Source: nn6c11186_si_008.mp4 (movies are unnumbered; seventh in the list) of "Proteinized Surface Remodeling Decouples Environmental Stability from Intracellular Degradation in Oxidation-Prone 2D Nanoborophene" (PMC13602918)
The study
Borophene (BPH), an atomically thin boron material, is exfoliated with human serum albumin to give proteinized borophene (PBPH). The authors compare the stability of BPH and PBPH outside cells and their uptake and fate in the human lung cancer line A549.

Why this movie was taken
It belongs to the live-cell holotomography of particle-treated A549 cells. The caption calls it a PBPH time-lapse but also says "BPH particles"; PBPH is the likely treatment. There is no fluorescent marker: grey level reports refractive index (printed scale 1.322 dark to 1.367 bright). The paper says untreated A549 cells contain high-index lipid droplets; nothing in the frames shown labels droplets or particles. Single panel. The caption says the movie goes through the Z-axis, so focal depth may change; when it does is not stated. Printed clock 00:00:00 to 12:00:00, time points 1 to 361 (2 min apart on average). Scale bar 5 µm.

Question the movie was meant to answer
Can particles and lipid droplets be told apart without labels, and where is each, over time and depth?

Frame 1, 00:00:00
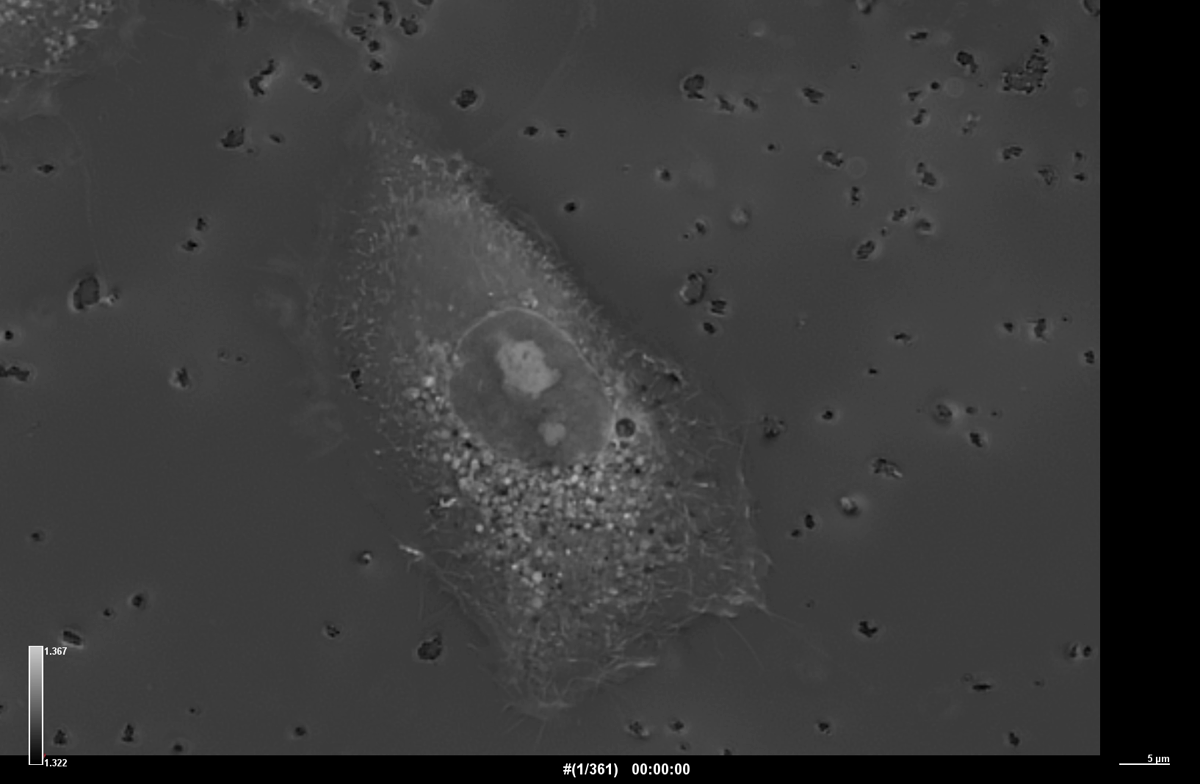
This is a living A549 lung carcinoma cell, a line derived from alveolar type II-like epithelium, surrounded by probable PBPH aggregates. Refractive index mainly reports local dry mass, so protein- and RNA-rich nucleoli stand out within the nucleus, and lipid should stand out from watery cytosol. Such cells normally store neutral lipid in droplets and take up particles by endocytosis or macropinocytosis, usually routing them towards perinuclear lysosomes. The experiment asks whether particles make that journey and can be told from droplets by index and behaviour alone.

At the start the cell is in interphase, well spread and attached, with an intact nuclear envelope and two nucleoli. Bright granules crowd one side of the nucleus; many are probably lipid droplets, though lysosomes or lamellar bodies could look similar. Darker spots among them may be fluid-filled vesicles. Fine threads in the thin periphery could be mitochondria or surface protrusions.

Most irregular dark bodies lie outside the cell, as expected of particles not yet taken up; their low apparent index may be a reconstruction effect of strongly scattering or absorbing material. A few overlap the cell margin. One smooth, round dark body, about 2 µm wide, sits beside the nucleus: a vacuole is likelier than a bare particle, but one plane cannot settle it.

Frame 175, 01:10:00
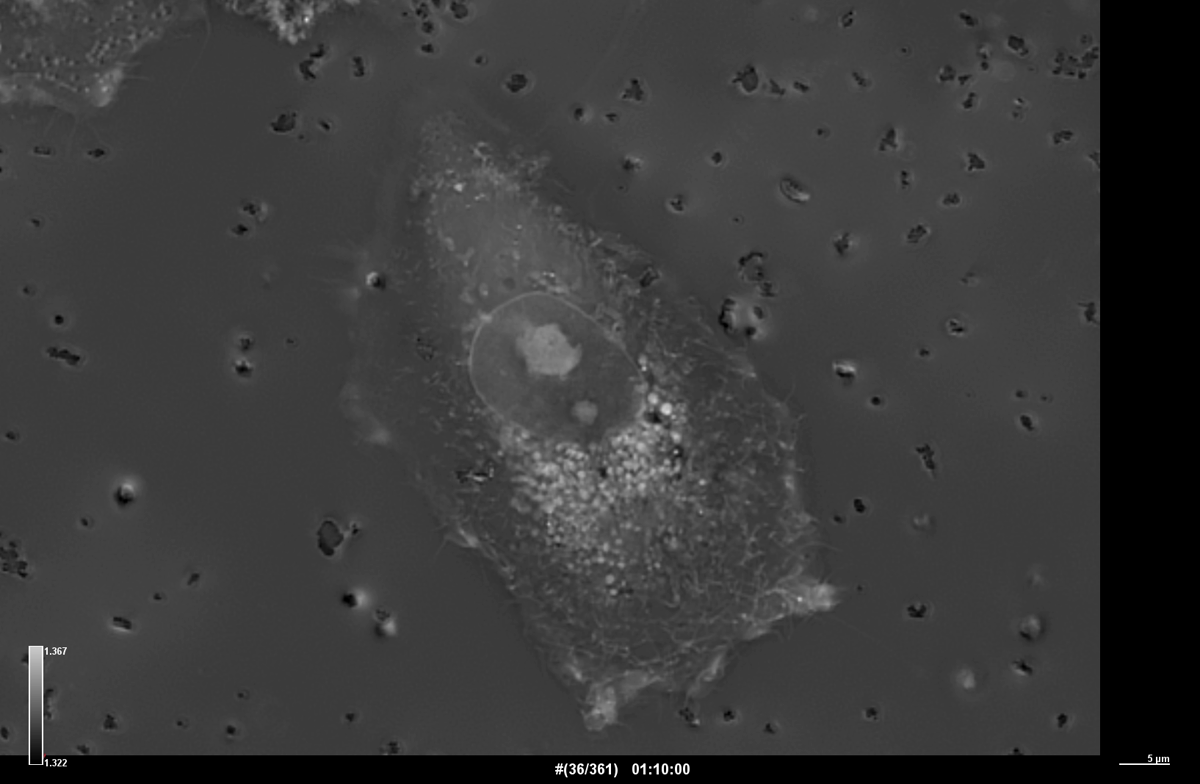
The cell is alive and exploratory: it builds thick ruffles along its broad lower margin and advances that edge by a few micrometres relative to nearby settled particles. This is probably Arp2/3-driven actin assembly, which can also feed macropinocytosis, though no cup is seen closing around a particle. The nucleus and both nucleoli stay intact.

The probable lipid droplets look more tightly packed below the nucleus, but focal depth changes, so redistribution is unproven. Curved threads now fill much of the peripheral cytoplasm, favouring mitochondria over surface protrusions for many of them.

A dark body persists beside the nucleus as the cell shifts, so it probably lies inside; it now looks smaller, with bright granules against it. An irregular aggregate near the opposite margin also keeps pace with the cell, suggesting attachment or uptake. Particles turned bright at about 22 min in another plane, supporting the idea that their low apparent index is an optical effect.

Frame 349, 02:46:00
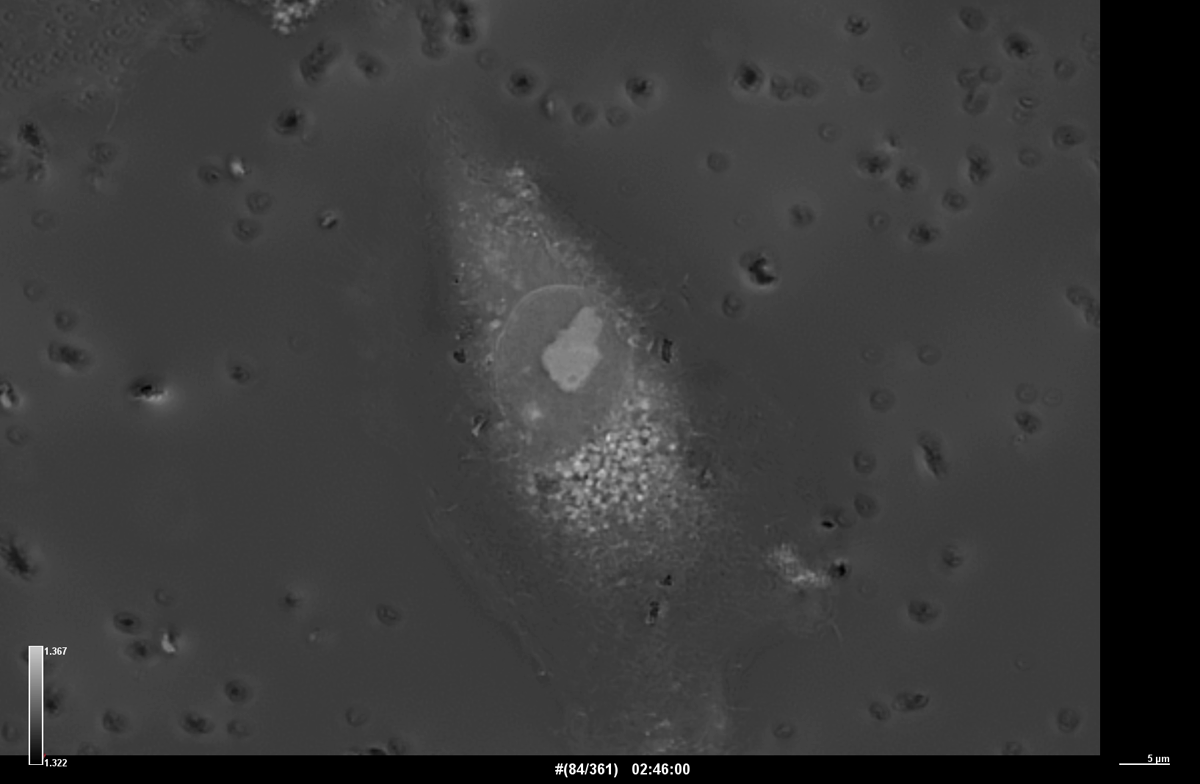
The cell sends out one main protrusion from its broad lower margin: the margin between the two corners hollows, and one corner ruffles and runs beyond the field by 02:46. Local actin assembly probably drives it. The other corner persists as a thin lamella, so the cell's apparent narrowing is largely a higher optical section, in which settled particles and peripheral threads blur.

The nucleus turns in plane, but unevenly. The line from the large to the small nucleolus swings about 15-20° by 02:00, drifts back, then turns about 40° between 02:18 and 02:24, for a net change of 45-50°; the large nucleolus's lobe turns with it. Focal change alone would not swing both together. In other cells, dynein and actin forces on the envelope rotate nuclei this way.

Probable lipid droplets remain packed against the nucleus, and several irregular dark bodies beside it stay sharp, so they lie above the substrate, on or inside the cell. A mottled bright clump about 7 µm long drifts past over the thin lamella at 02:42-02:46. It is as bright as the droplets, so high index is not unique to lipid. The round dark body can no longer be followed confidently.

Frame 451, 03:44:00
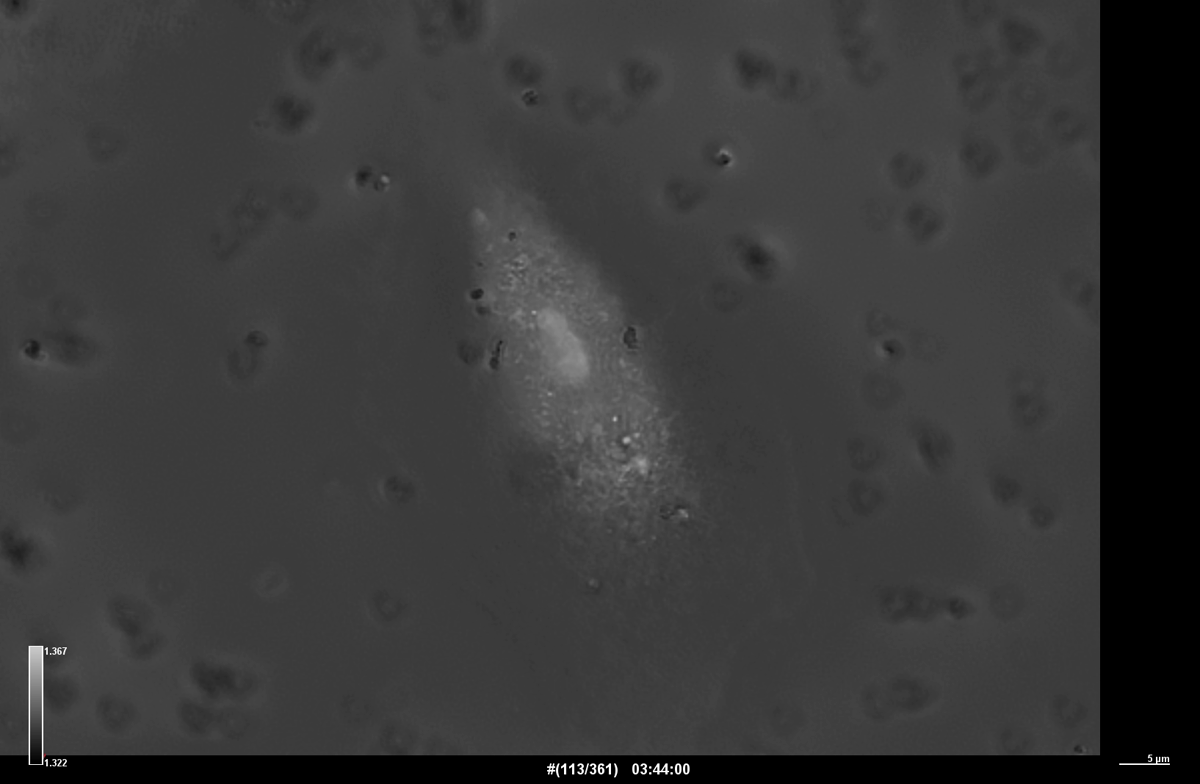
The cell holds its polarised shape while its nucleus turns back: the large nucleolus swings about 50° in the direction opposite to the earlier turn and ends near its original tilt, and the small one moves from beside its lower end back beneath it before leaving focus. The nucleus therefore rocks under fluctuating cytoskeletal forces rather than rotating steadily one way, though rising focus adds some uncertainty to the last angles.

Irregular dark bodies now behave differently from settled particles. Those on the cell's flanks stay sharp as focus climbs and the substrate blurs, and one beside the nucleus shifts about 3 µm inward with the margin. Another, if tracked correctly, moves nearly 10 µm toward the nucleus while the nucleus barely shifts. Rearward flow of cortical actin carrying surface-bound particles is a likely cause; microtubule transport after uptake is possible, and neither proves internalisation.

A thin-rimmed round vesicle nearly 2 µm wide in the cytoplasm on the far side of the nucleus from the droplets, visible from about 03:08, could be a macropinosome, or could simply have entered focus. Probable lipid droplets thin out because this plane is higher, so lipid loss cannot be inferred.

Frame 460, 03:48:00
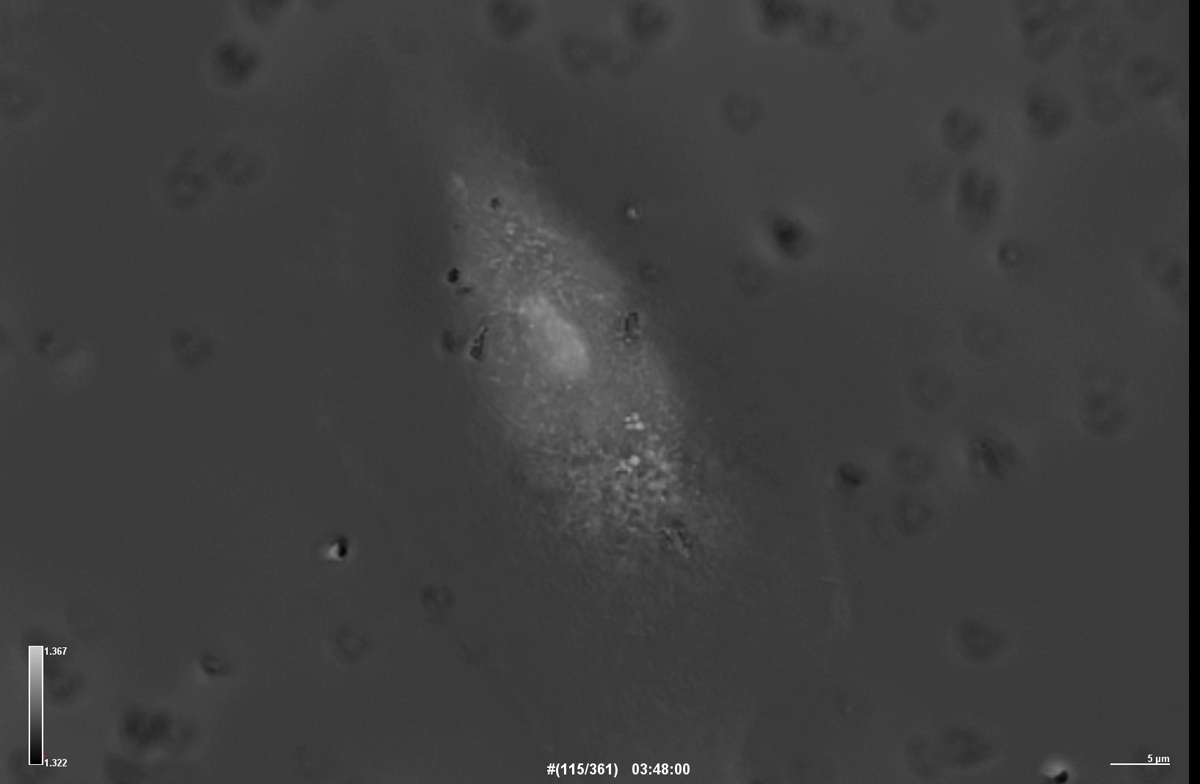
The cell holds its position and keeps its particle load. Once the enlargement of the view (shown by the longer scale bar) is allowed for, the dark bodies on both flanks and the one at the droplet-rich end keep nearly the same positions relative to the large nucleolus, which turns little if at all.

Around the cell, sharp particles appear in new places in each frame, while the blurred settled ones keep their pattern. These are probably suspended aggregates drifting through the focal plane. Against that turnover, the steadiness of the flank bodies supports adhesion to the membrane or uptake, but cannot separate the two. It also makes the earlier 10 µm inward track less certain, because one particle could have replaced another.

Near the nucleus, about four compact, rounded, high-index granules now resolve as a cluster, with more packed towards the protrusion. They are probably lipid droplets brought into better focus, too quick a change for new lipid synthesis and further evidence against the earlier thinning being lipid loss.

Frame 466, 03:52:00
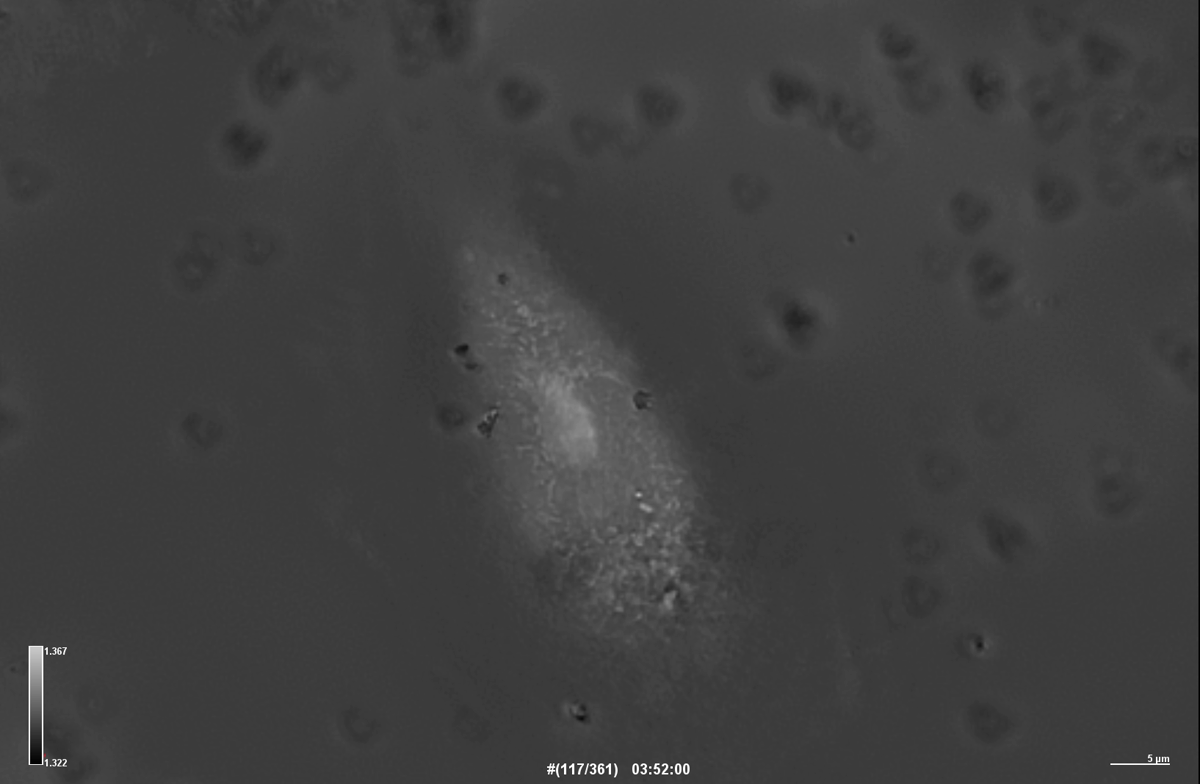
The cell as a whole stays put. Its large nucleolus keeps station with the blurred settled particles, so the apparent jump of the scene is a shift of the view, not migration. One part of its particle load does move: the dark body at the droplet-rich end ends up about 2 µm closer to the nucleus and flank bodies, mostly after 03:50. If it is the same aggregate, about 1 µm/min fits rearward cortical flow from the protrusion. Microtubule transport after uptake is also possible, and its altered shape and new bright side leave room for tilting, a focal change or replacement by another aggregate. The flank bodies barely move, though the one on the droplet side looks more compact.

The four-granule cluster does not persist: separate spots replace it at 03:50, then a spot and a short rod at 03:52. Droplets jostling in depth, or a slight focal change, explain this better than fusion. Short threads, probably mitochondria, now line the nucleus more distinctly.

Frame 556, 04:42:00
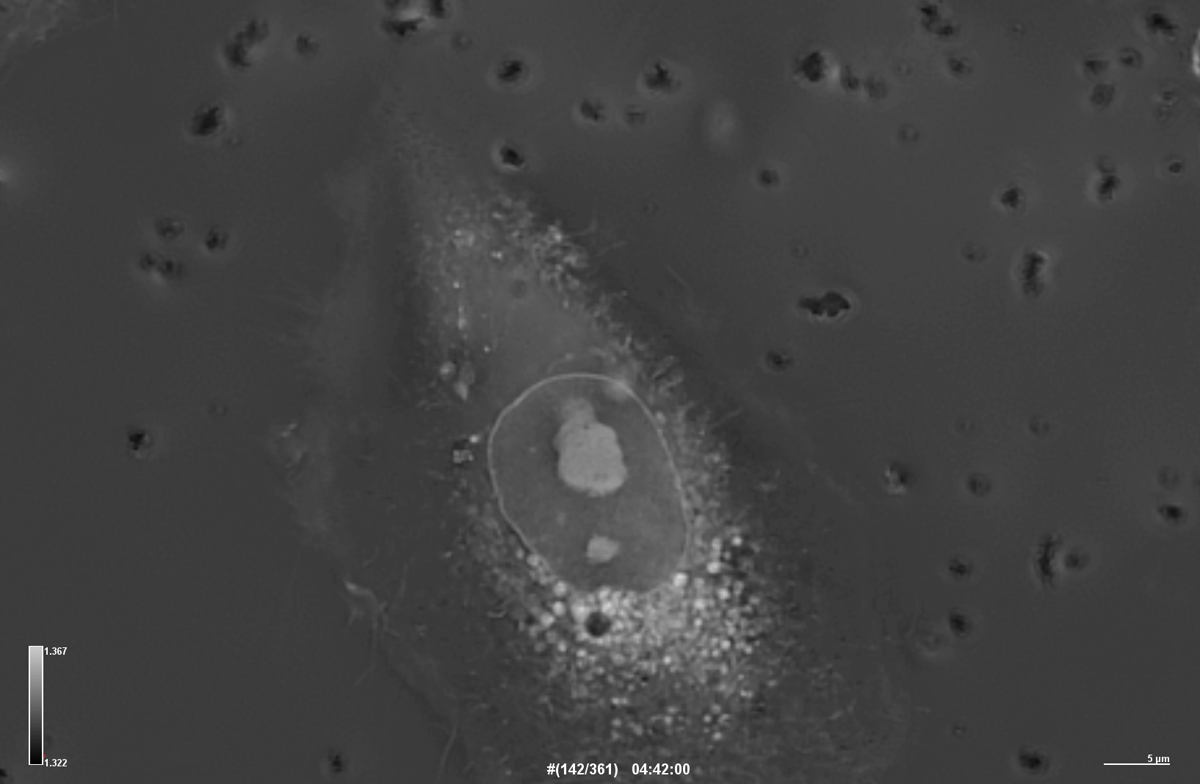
The cell has kept its lipid-like store and an intact interphase nucleus. Focus drops between 04:32 and 04:42, exposing the complete envelope, both nucleoli and round, high-index granules packed against the nucleus's protrusion-side end. Their return confirms that the earlier thinning was not lipid loss. The lower plane also shows a thin lamella still skirting the cell, so its flanks have not yet retracted.

A smooth, dark sphere about 2 µm wide sits among these granules at mid-nuclear depth, so it is probably intracellular. Its resemblance to the first body favours a persistent vacuole, though its contents and identity remain unproven. The thin-rimmed vesicle beyond the nucleus is still seen until about 04:36, so it was more than a brief entry into focus. Most flank aggregates visible through 04:32 are absent from this plane, placing them higher, probably on or near the dorsal membrane.

The large nucleolus tilts slightly further until about 04:12, then swings back by 40-50° to upright by 04:32, a second reversal that suggests rocking under cytoskeletal forces, although changing optical sections could contribute. The droplet-end aggregate appears farther out at 04:00, then cannot be followed, weakening my earlier suggestion of inward cortical transport.

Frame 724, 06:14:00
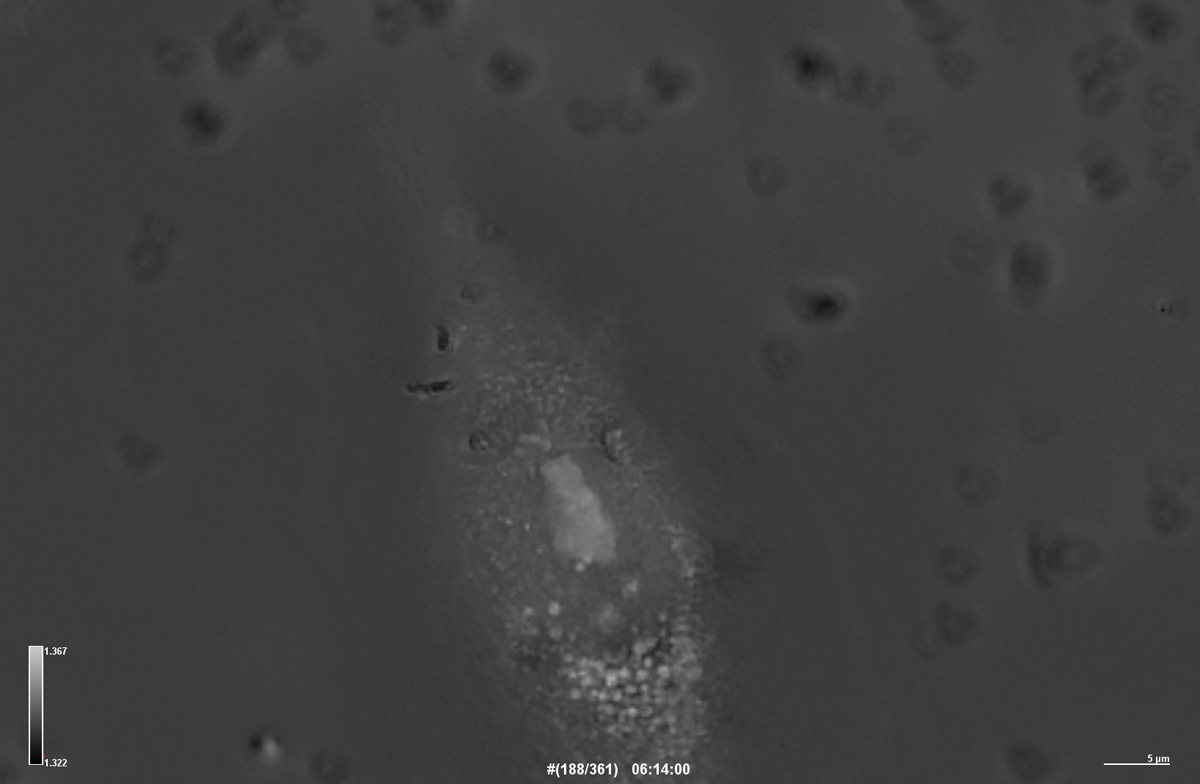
The cell now migrates rather than only stretching. While focus stays high from 05:12, the nucleus and large nucleolus move about 4 µm toward the protrusion past fixed settled particles, at roughly 4 µm/h, and the droplet-rich cytoplasm advances with them. Thick cytoplasm withdraws from the opposite, tapering end, so traction in front and actomyosin contraction behind probably share the work. The nucleolus tilts until about 06:00, then partly rights itself at similar focus, strengthening the case for real nuclear rocking.

The particle load returns as focus rises, confirming its dorsal position. One body beside the nucleus travels forward with it, whereas those on the opposite flank stay nearly still or slip backward as the nucleus passes. Surface-bound aggregates on rearward-flowing cortex would do this; internalisation remains unproven.

The dark sphere can be followed at nearly every time point as it slides about 5 µm along the nuclear margin by 04:56 and stays there until 05:04, so this is one mobile intracellular body, most like a vacuole. From about 05:36 a thin-rimmed round body about 3 µm wide sits at the flank beside the nucleus; it could be a macropinosome or a small membrane bleb, and no particle is clearly inside. Droplets persist, some apparently overlying the nucleus.

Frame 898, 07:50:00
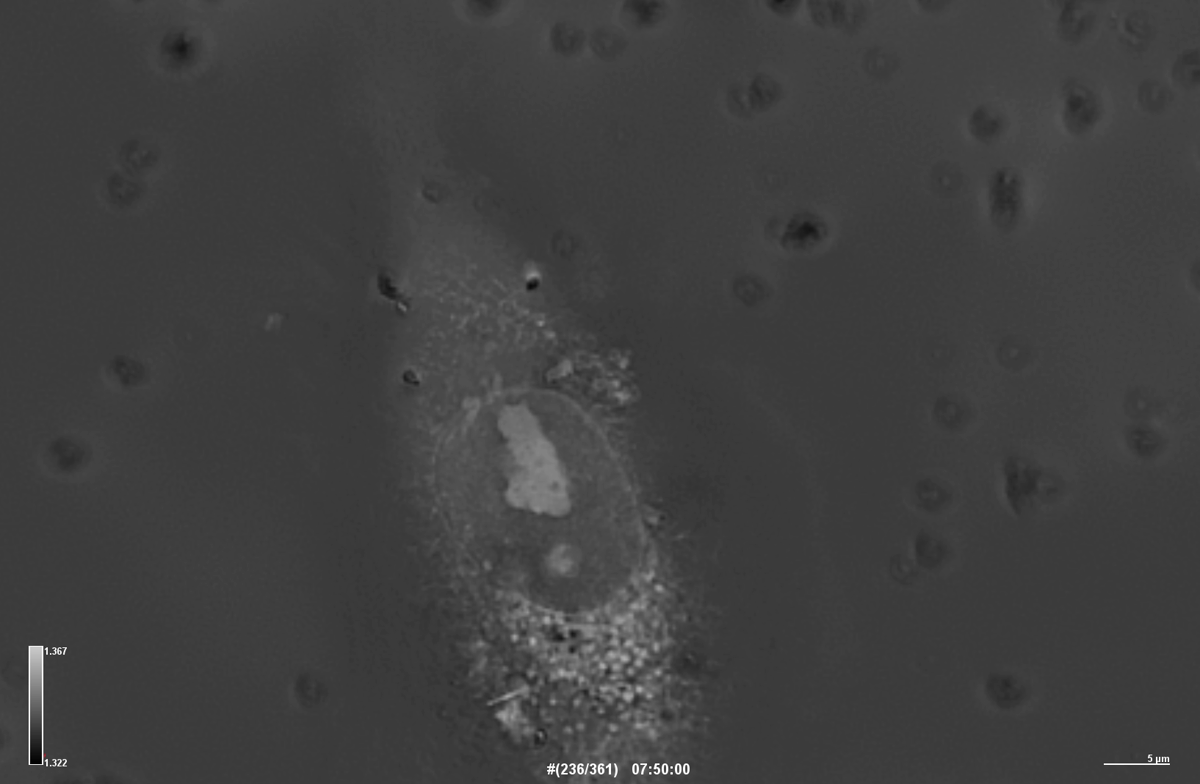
The cell stays in interphase and its migration slows. Past the settled particles, the nucleus advances about 2.5 µm, almost all of it before about 07:20, then stalls; this uneven progress probably reflects intermittent traction and rear release. The large nucleolus rocks slightly and ends at much its starting tilt, so sustained rotation has stopped.

Probable droplets fade at 07:02 as focus rises, then return, so the store persists. The thin-rimmed body at the flank is sharpest in these high planes, until about 07:08, placing it near the dorsal surface; a bleb or macropinosome both remain possible. By 07:50 the plane is mid-nuclear, with the envelope complete and both nucleoli sharp. No 2 µm dark sphere appears beside the nucleus, only smaller dark spots among the droplets; it may simply lie at another depth.

Beside the droplets lies a straight bright rod about 3 µm long with an irregular bright clump, and a mottled cluster sits at the nucleus's rear shoulder. Their shapes suggest particles rather than round droplets, so brightness alone cannot separate the two. Their depth is compatible with uptake, but attachment to the cell's side remains possible.

